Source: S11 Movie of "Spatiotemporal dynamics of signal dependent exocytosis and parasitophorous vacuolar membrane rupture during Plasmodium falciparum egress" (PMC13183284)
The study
The authors use live fluorescence microscopy of Plasmodium falciparum schizonts in human red blood cells to study secretion from egress-specific vesicles (exonemes), rupture of the vacuolar membrane and release of daughter parasites (merozoites).

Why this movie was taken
It tests the role of PfERC, an ER calcium-binding protein. PfERC-glmS/PMX-SEP parasites were given glucosamine from the ring stage to knock down PfERC, held with the reversible PKG inhibitor compound 1 for 4 h from 44 h post-invasion, then washed and filmed. The M9 control is in a separate movie. Genotype is taken from the file order and caption; it is not printed in the frames. Left: transmitted light. Right: PMX-SEP (grey), an exoneme protease fused to a pH-sensitive GFP, quenched in acidic compartments and fluorescent at neutral pH. Widefield, one frame every 45 s, clock 00m00s to 29m15s. Scale bar 5 µm.

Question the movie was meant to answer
After the inhibitor is removed, what happens to the PMX-SEP signal and to the infected cells when PfERC is reduced?

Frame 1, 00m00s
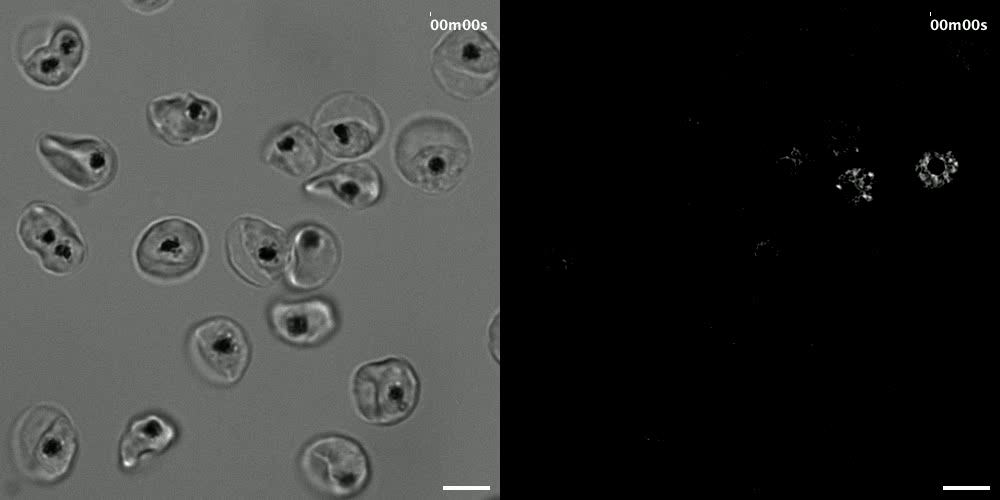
Each infected red cell holds a schizont, a parasite dividing into merozoites inside a parasitophorous vacuole, with haemozoin left from haemoglobin digestion packed into one dark mass. Two cells contain two such masses, probably double infections. Normally, PKG activation raises parasite calcium and exonemes fuse with the plasma membrane, delivering proteases such as SUB1 into the vacuole; the vacuolar membrane then ruptures, the red cell membrane follows and merozoites escape. PMX is the protease that activates SUB1, and earlier work found that PfERC, an ER calcium-binding protein, is needed for PMX maturation. The movie asks whether schizonts short of PfERC can still secrete and egress once compound 1 is gone.

At this first time point the cells are intact, with no freed merozoites, and most are nearly dark, consistent with PMX-SEP held in acidic exonemes, although low expression would look the same. Two schizonts already shine in a lacy pattern around unlabelled spaces; in one it encircles the haemozoin, as expected if PMX-SEP has reached the neutral vacuolar space between merozoites. These two may have discharged before filming began, but reporter in a neutral secretory compartment is also possible. A few neighbours show only faint specks.

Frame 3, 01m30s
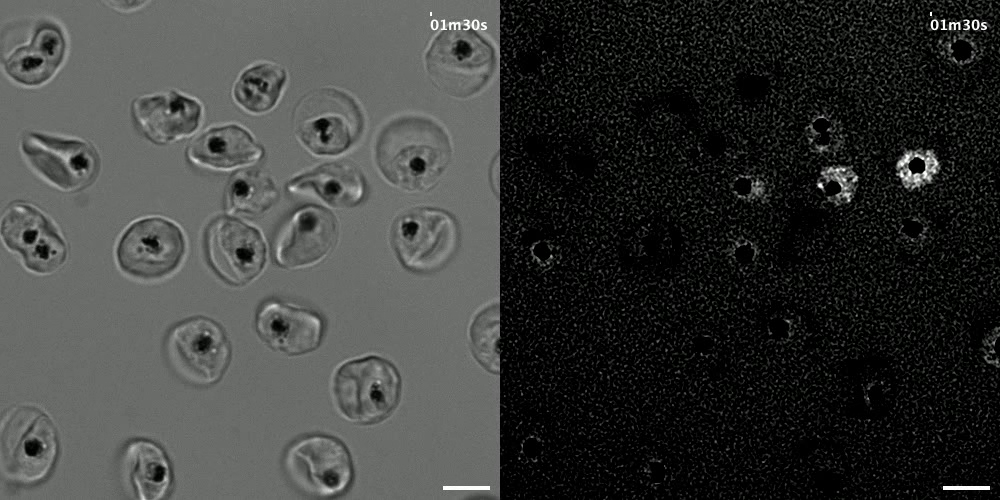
No schizont has ruptured and no merozoites are free, so the vacuole and red cell membranes still hold in the infected cells that can be followed; those newly in view have simply drifted in. This early quiet is unsurprising, because egress typically takes many minutes after compound 1 washout, and it does not yet reveal a PfERC defect.

The two PMX-SEP-positive schizonts remain the brightest. Their lacework looks more filled in around the haemozoin, which could mean reporter is spreading between merozoites. However, grain rises across the cell-free medium too, so the display gain has probably changed, perhaps as the brightest signal bleached, and new secretion cannot be inferred. The faint PMX-SEP rims now visible around haemozoin in several neighbours are probably weak signal revealed by the same change: residual fluorescence from exonemes or the secretory pathway, or autofluorescence. No schizont shows a clear dark-to-bright switch of the kind expected when exonemes discharge.

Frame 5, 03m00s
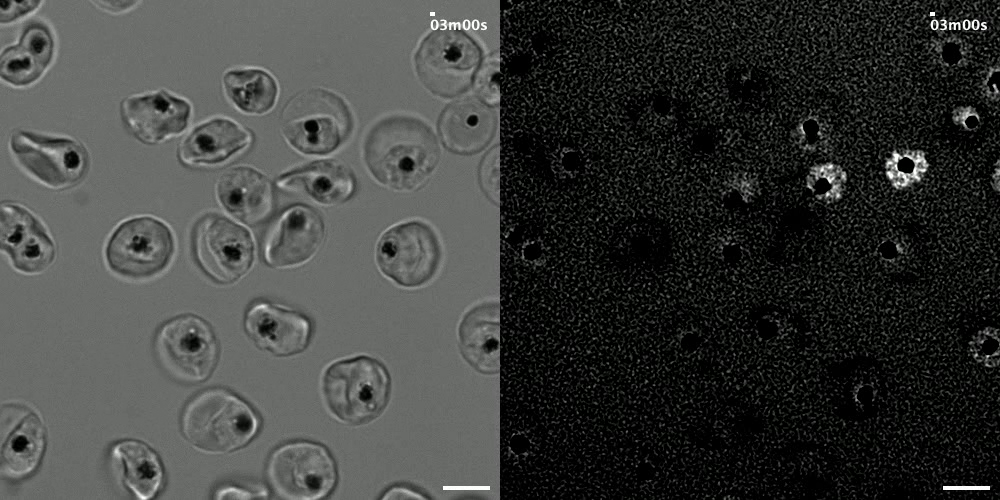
The schizonts remain intact 3 minutes into filming: none that can be followed ruptures, and none makes a sustained dark-to-bright switch that would mark exoneme discharge. In the two brightest, PMX-SEP stays over the parasite and does not fill the rest of the host cell, sparing the pale cytoplasm of the large round cell and the tail of the teardrop-shaped neighbour. If the reporter is already in the vacuole, this argues that the vacuolar membrane still holds; reporter retained inside merozoites or in the secretory pathway would look similar. Their lacework shifts in detail without a lasting gain, so it gives no evidence of further secretion.

A third moderately bright schizont, beside the large round cell, settled into focus already carrying its signal, so it did not switch on here. Faint signal elsewhere fluctuates with focus and background grain. The quiet still cannot separate a PfERC defect from the normal delay after compound 1 removal.

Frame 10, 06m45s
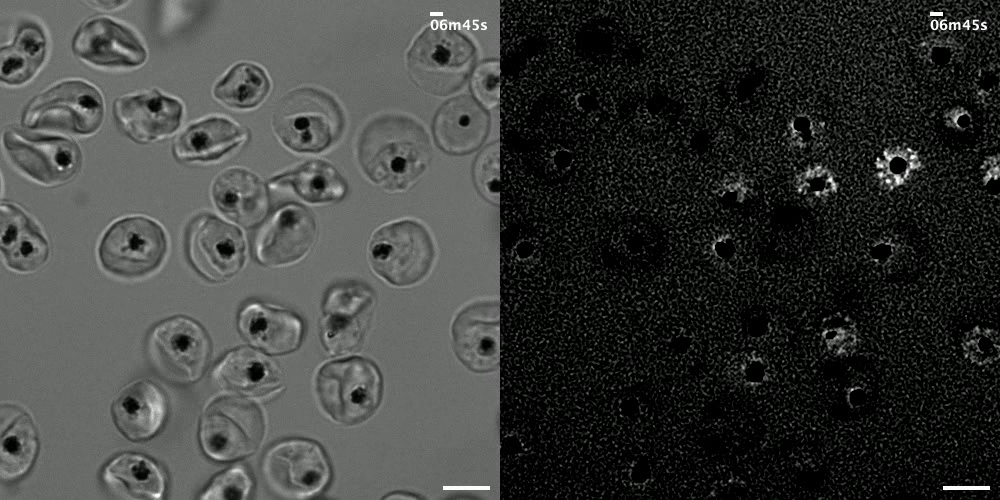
Nearly 7 minutes in, the schizonts remain intact. None that can be followed ruptures or makes a sustained dark-to-bright PMX-SEP switch, so the interval shows no clear exoneme discharge or egress. Most of the apparent change comes from more infected cells settling into the field. One, below the central group, is already PMX-SEP-positive when it arrives, still out of focus, so its signal was not gained here.

In the brightest schizont, PMX-SEP resolves into coarser clumps around the haemozoin, and its teardrop-shaped neighbour dims somewhat. Bleaching and focus could explain both. Neither shows signal spreading into the host cytoplasm, so there is no evidence of vacuolar rupture.

In one dark round cell, the haemozoin clump keeps changing shape, as crystals do when still loose in the digestive vacuole. That parasite may be less mature, so some silent cells may simply not be ready to egress, whatever their PfERC level.

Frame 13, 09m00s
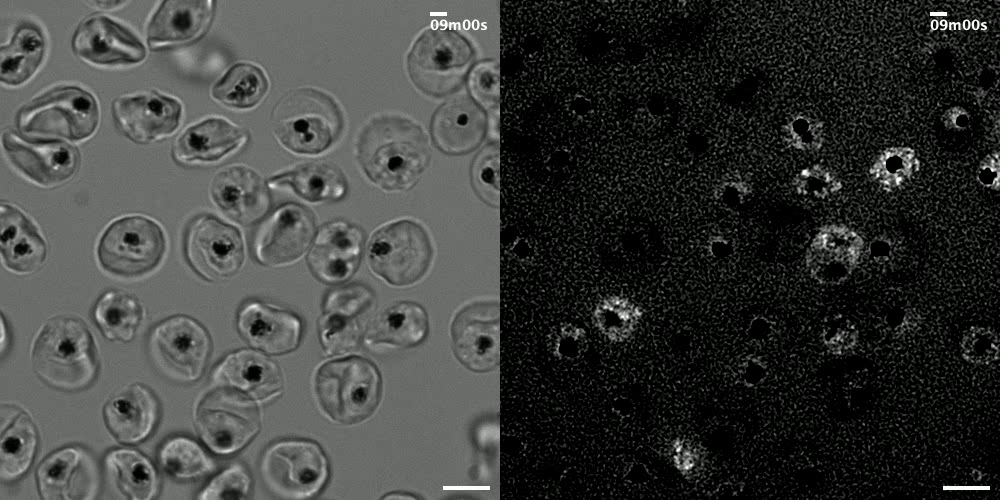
The resident schizonts still hold together at 9 minutes: none ruptures, no merozoites are freed, and none of the dark ones makes a lasting switch to bright PMX-SEP. The added fluorescence comes with new infected cells settling into the layer. Four of them carry clear signal as soon as they can be seen, so their reporter reached a neutral compartment earlier, and when that happened is unknown.

The most informative newcomer is a double infection with two haemozoin masses. Its PMX-SEP covers most of the red cell, brighter around one mass. Two large parasites could fill the cell this way, but reporter leaking through a ruptured vacuole would look similar. The red cell membrane still encloses it.

In the brightest schizont, the border between parasite and pale host cytoplasm is harder to trace. This may be focus or early vacuolar change; PMX-SEP remains clustered around the haemozoin without filling the host cell, so rupture is not shown.

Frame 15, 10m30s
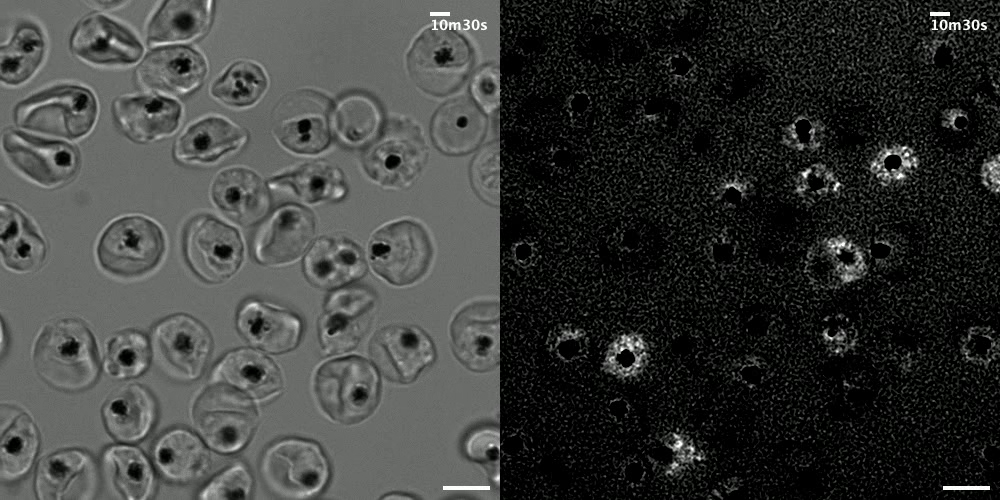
The double infection now argues against the leak considered earlier. As this red cell turns, its two haemozoin masses come to lie side by side and PMX-SEP resolves around only one of them, leaving the other half much dimmer. Reporter released into shared host cytoplasm should surround both parasites, so overlap of the two before the turn better explains the earlier broad signal. The sister parasites probably occupy separate vacuoles and differ in maturity, reporter level or secretion, despite sharing a host cell and the same washout.

The small schizont that arrived already bright keeps a compact ring of PMX-SEP around its haemozoin, sharper as it settles, so this is not new discharge. The brightest schizont's red cell now has a coarser, lumpier outline, possibly early vacuolar or host-membrane change, but its PMX-SEP remains clustered and no merozoites escape. No resident dark schizont switches on, so clear secretion and egress remain unseen at 10m30s.

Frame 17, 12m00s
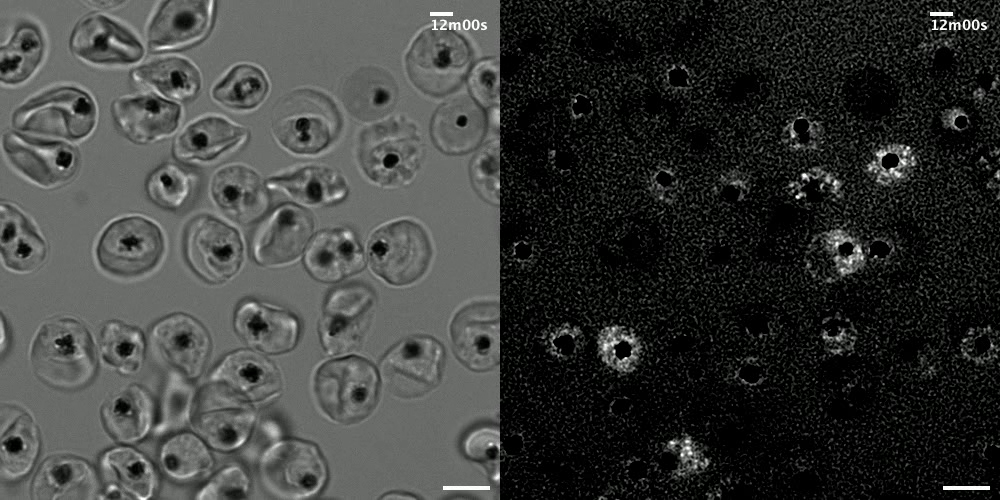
A schizont cut off by the edge of the field probably opens its vacuole while its red cell still holds. At 11m15s PMX-SEP fills the parasite at about 2.3 times background; by 12m00s it falls to 1.2, although a neighbour stays steady. Only spots remain, yet the host outline persists and merozoites suddenly stand out inside it. In other work, sudden merozoite visibility marks vacuolar rupture (PMC8167364). Soluble reporter has probably escaped its compartment; rotation and focus may exaggerate the drop.

In the doubly infected cell, PMX-SEP stays around one haemozoin mass, again arguing against leakage into shared host cytoplasm. The brightest schizont's host grows more scalloped and its pale cytoplasm shrinks, while reporter stays around the haemozoin, so its vacuole probably still holds. The small bright schizont's host looks knobbly.

A pale disc with haemozoin now lies where a sharp-rimmed cell was. It is darker than the medium, suggesting retained haemoglobin rather than lysis. No merozoites are free, and no followed dark schizont switches on.

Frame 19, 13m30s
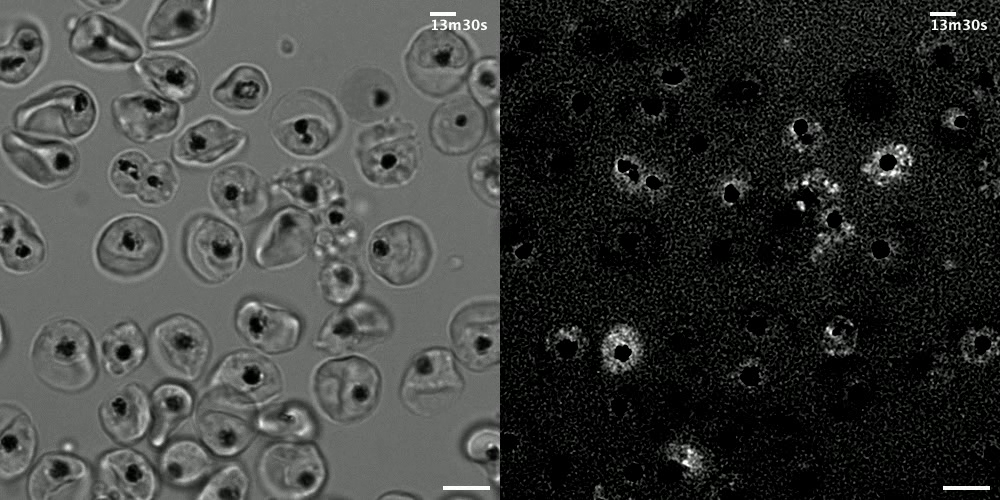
The doubly infected red cell is the first to release merozoites. Its host membrane gives way between 12m00s and 12m45s, leaving a cluster of small round bodies, and by 13m30s these have spread from the residual haemozoin. PMX-SEP breaks from one compact patch into dimmer patches among them, so some reporter probably stays on or in the merozoites while soluble reporter is diluted into the medium. The dim sister, haemozoin still inside, is now a separate round body, probably an unready parasite expelled when its host broke. Egress is therefore possible here, perhaps because knockdown is incomplete.

A newly settled cell turns flat and proves to be another double infection, with PMX-SEP concentrated over one of its two joined parasites. Sister parasites again differ inside one host.

The teardrop-shaped host turns lumpy around scattered PMX-SEP spots, perhaps approaching rupture. The brightest schizont stays enclosed, its pale host cytoplasm reduced to a ragged strip beside the parasite. At the field edge, the red cell still holds its separated merozoites and a few dim spots.

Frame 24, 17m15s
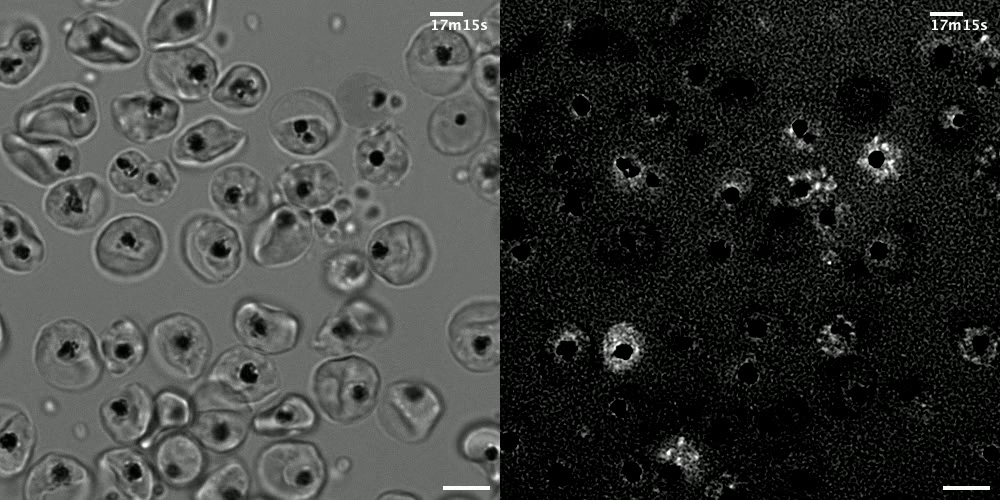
The brightest and teardrop-shaped schizonts approach egress. The brightest schizont's host, about 8 µm wide at the start, has shrunk around a rounded parasite about 5 µm wide, with ragged host remnants beside it. Because the haemozoin hardly moves while the pale host cytoplasm disappears, collapse of the host explains this better than a turn. PMX-SEP stays around the haemozoin, without the sudden loss seen in the schizont at the field edge, so the vacuole is probably still closed. In other studies the vacuole rounds up before it ruptures (PMC11731718); here its membrane is unlabelled. The teardrop-shaped host also rounds around its spots.

At the field edge, the host outline still encloses separate merozoites, and dim PMX-SEP spots shift among them, probably carried by merozoites. The ruptured double infection keeps shedding merozoites while signal around its haemozoin fades; its sister stays closed and dim.

No second red cell releases merozoites by 17m15s, and the followed dark schizonts remain dark.

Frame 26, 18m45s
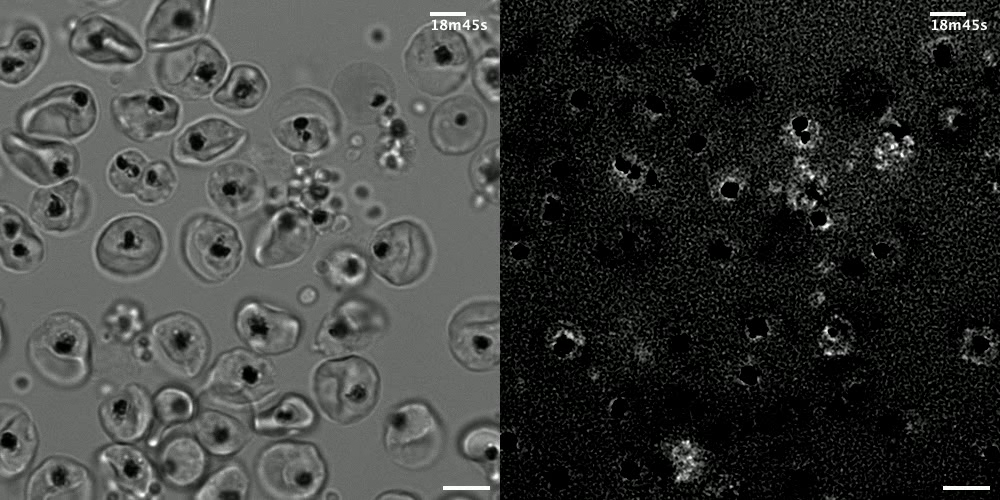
Three more schizonts break their host cells, all already PMX-SEP-positive, so egress is no longer a single escape. The small bright schizont opens between 17m15s and 18m00s. A few merozoites come loose, but most stay in a knobbly cluster around the haemozoin, which shifts a few micrometres and lifts out of focus. Its signal falls to a faint haze, fitting loss of soluble reporter, though focus adds to the drop.

The teardrop-shaped schizont is breaking up by 18m00s, and its merozoites spread by 18m45s. The brightest still looks enclosed at 18m00s; 45 s later its merozoites lie beside its haemozoin, with PMX-SEP in small rings about 1.3 µm across, near merozoite size, suggesting reporter at their surface or periphery. The earlier host collapse and rounding therefore preceded egress in both.

At the field edge, the host outline still holds its merozoites although most reporter vanished by 12m00s. Followed dark schizonts neither brighten nor rupture, consistent with egress following prior discharge, although immaturity could explain them too.

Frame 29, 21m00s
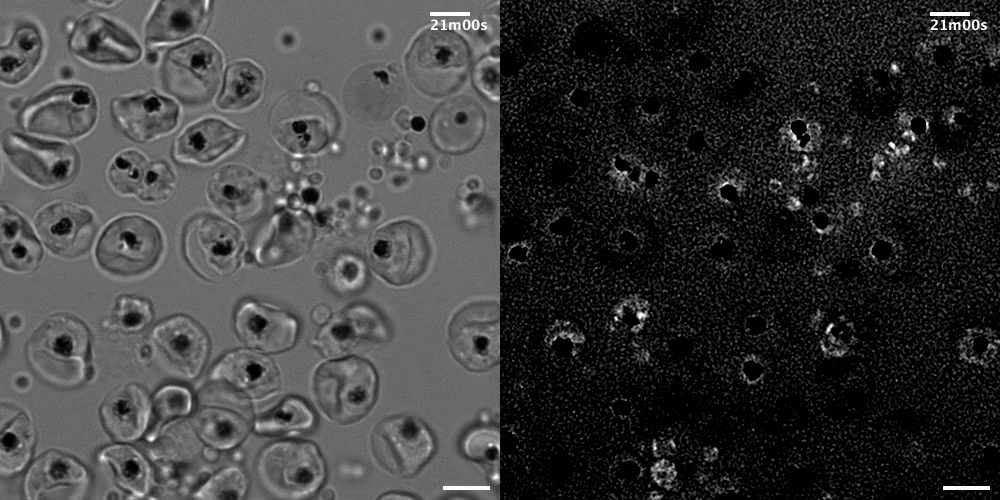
Two more red cells release merozoites between 19m30s and 20m15s. At the field edge, the host that lost most of its PMX-SEP by 12m00s finally breaks and its merozoites spill into view. If that loss marked vacuolar rupture, host rupture followed about 8 minutes later, so the two membranes opened as separate steps.

An already positive schizont in the crowded lower cluster changes from a smooth round cell to blurred, scattered merozoites with a dim haze. By 21m00s PMX-SEP there forms a speckled ring nearly 3 µm wide beside the haemozoin and a weaker one around a thin-walled vesicle. These exceed single merozoites, so some reporter probably sits on membrane remnants.

The small bright schizont's knobbly remnant settles back into focus and its signal partly returns, to about 40% of the value before rupture. Focus therefore explains part of the earlier loss, and most of its merozoites remain attached.

Several PMX-SEP-positive schizonts stay enclosed, and the dark ones show no lasting switch.

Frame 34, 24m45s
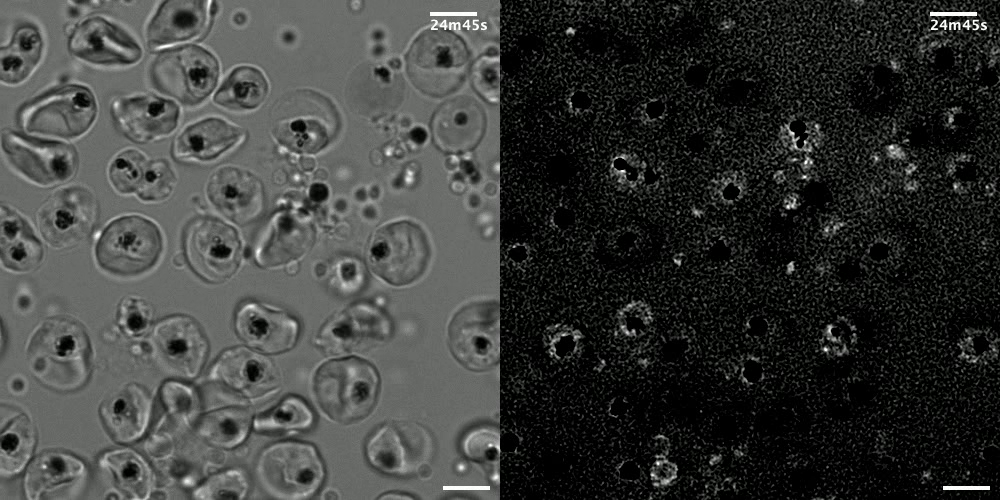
No further schizont clearly ruptures in this interval, so the earlier run of escapes gives way to dispersal of what was released. Near the upper ruptured schizonts, merozoites keep spreading from residual haemozoin. PMX-SEP spots there shift and regroup between frames and separate from the dark haemozoin body, which ends up almost free of signal. This supports some reporter leaving on or in merozoites. At the field edge, a faint ring of PMX-SEP surrounds the residual haemozoin and the few merozoites still beside it, left from the host that broke by 20m15s.

The knobbly remnant left of the central group keeps PMX-SEP around its haemozoin, its merozoites still undispersed. In the lower cluster, reporter instead stays on a ring beside the haemozoin and on a fainter one matching a thin-walled vesicle, probably membrane fragments.

Other PMX-SEP-positive schizonts stay enclosed without a clear change, so they may be waiting or stalled after secretion. A dark schizont left of centre becomes rounder and grainier, but it moves; turning explains this best. The other followed dark schizonts stay dark too.

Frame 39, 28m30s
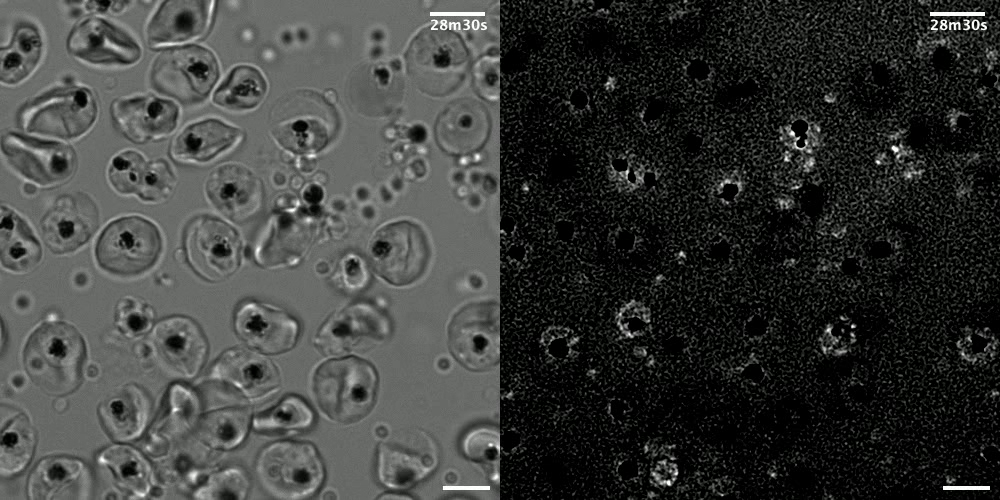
Egress has largely paused: no schizont clearly ruptures between 24m45s and 28m30s, and the dark ones that can be followed still show no lasting PMX-SEP rise. After nearly 30 minutes, many schizonts have therefore neither visibly discharged exonemes nor released merozoites. That would fit impaired secretion with reduced PfERC, but immaturity or weak reporter expression would look the same.

The PMX-SEP-positive schizonts that remain enclosed keep their signal around the haemozoin, and their brightness only flickers with focus. Reporter in a neutral compartment is evidently not enough for prompt rupture in these cells; a block at vacuolar opening or host rupture is possible, but neither membrane is labelled.

Around the upper ruptured schizonts, merozoites now disperse only slowly, and PMX-SEP spots jostle and regroup without steady loss, as expected if reporter is bound to parasites or membrane fragments. The dark schizont left of centre now shows its parasite beside pale host cytoplasm, which strengthens turning as the explanation for its earlier graininess.

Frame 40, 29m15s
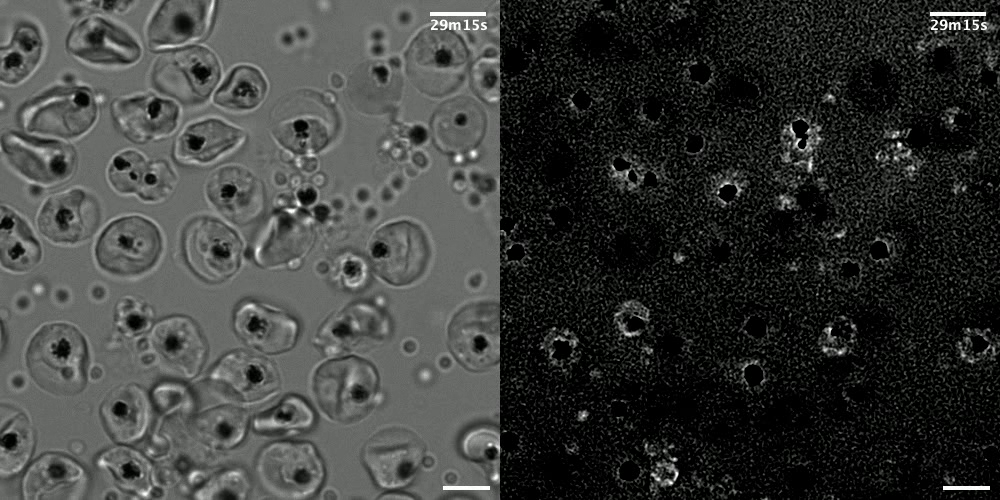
The movie ends with the system still quiet: no further schizont ruptures in the last 45 s, and the followed dark ones make no switch to bright PMX-SEP. The thin rims sharpening around haemozoin in several dark schizonts are focus and contrast effects, not secretion. In the round dark schizont left of centre, haemozoin crystals still rearrange, probably loose in a fluid digestive vacuole, so immaturity remains plausible there. A folded infected cell in the lower cluster, its haemozoin out of focus, flexes without gaining signal or releasing anything.

Over 29 minutes, six already positive schizonts broke their host cells, other positive ones stayed enclosed, and most dark ones did neither. No clear exoneme discharge was captured. That is compatible with PfERC supporting secretion, with the escapes reflecting residual PfERC, but low reporter expression and immaturity are not excluded. Attributing the silence to PfERC needs comparison with the M9 control and the knockdown level.

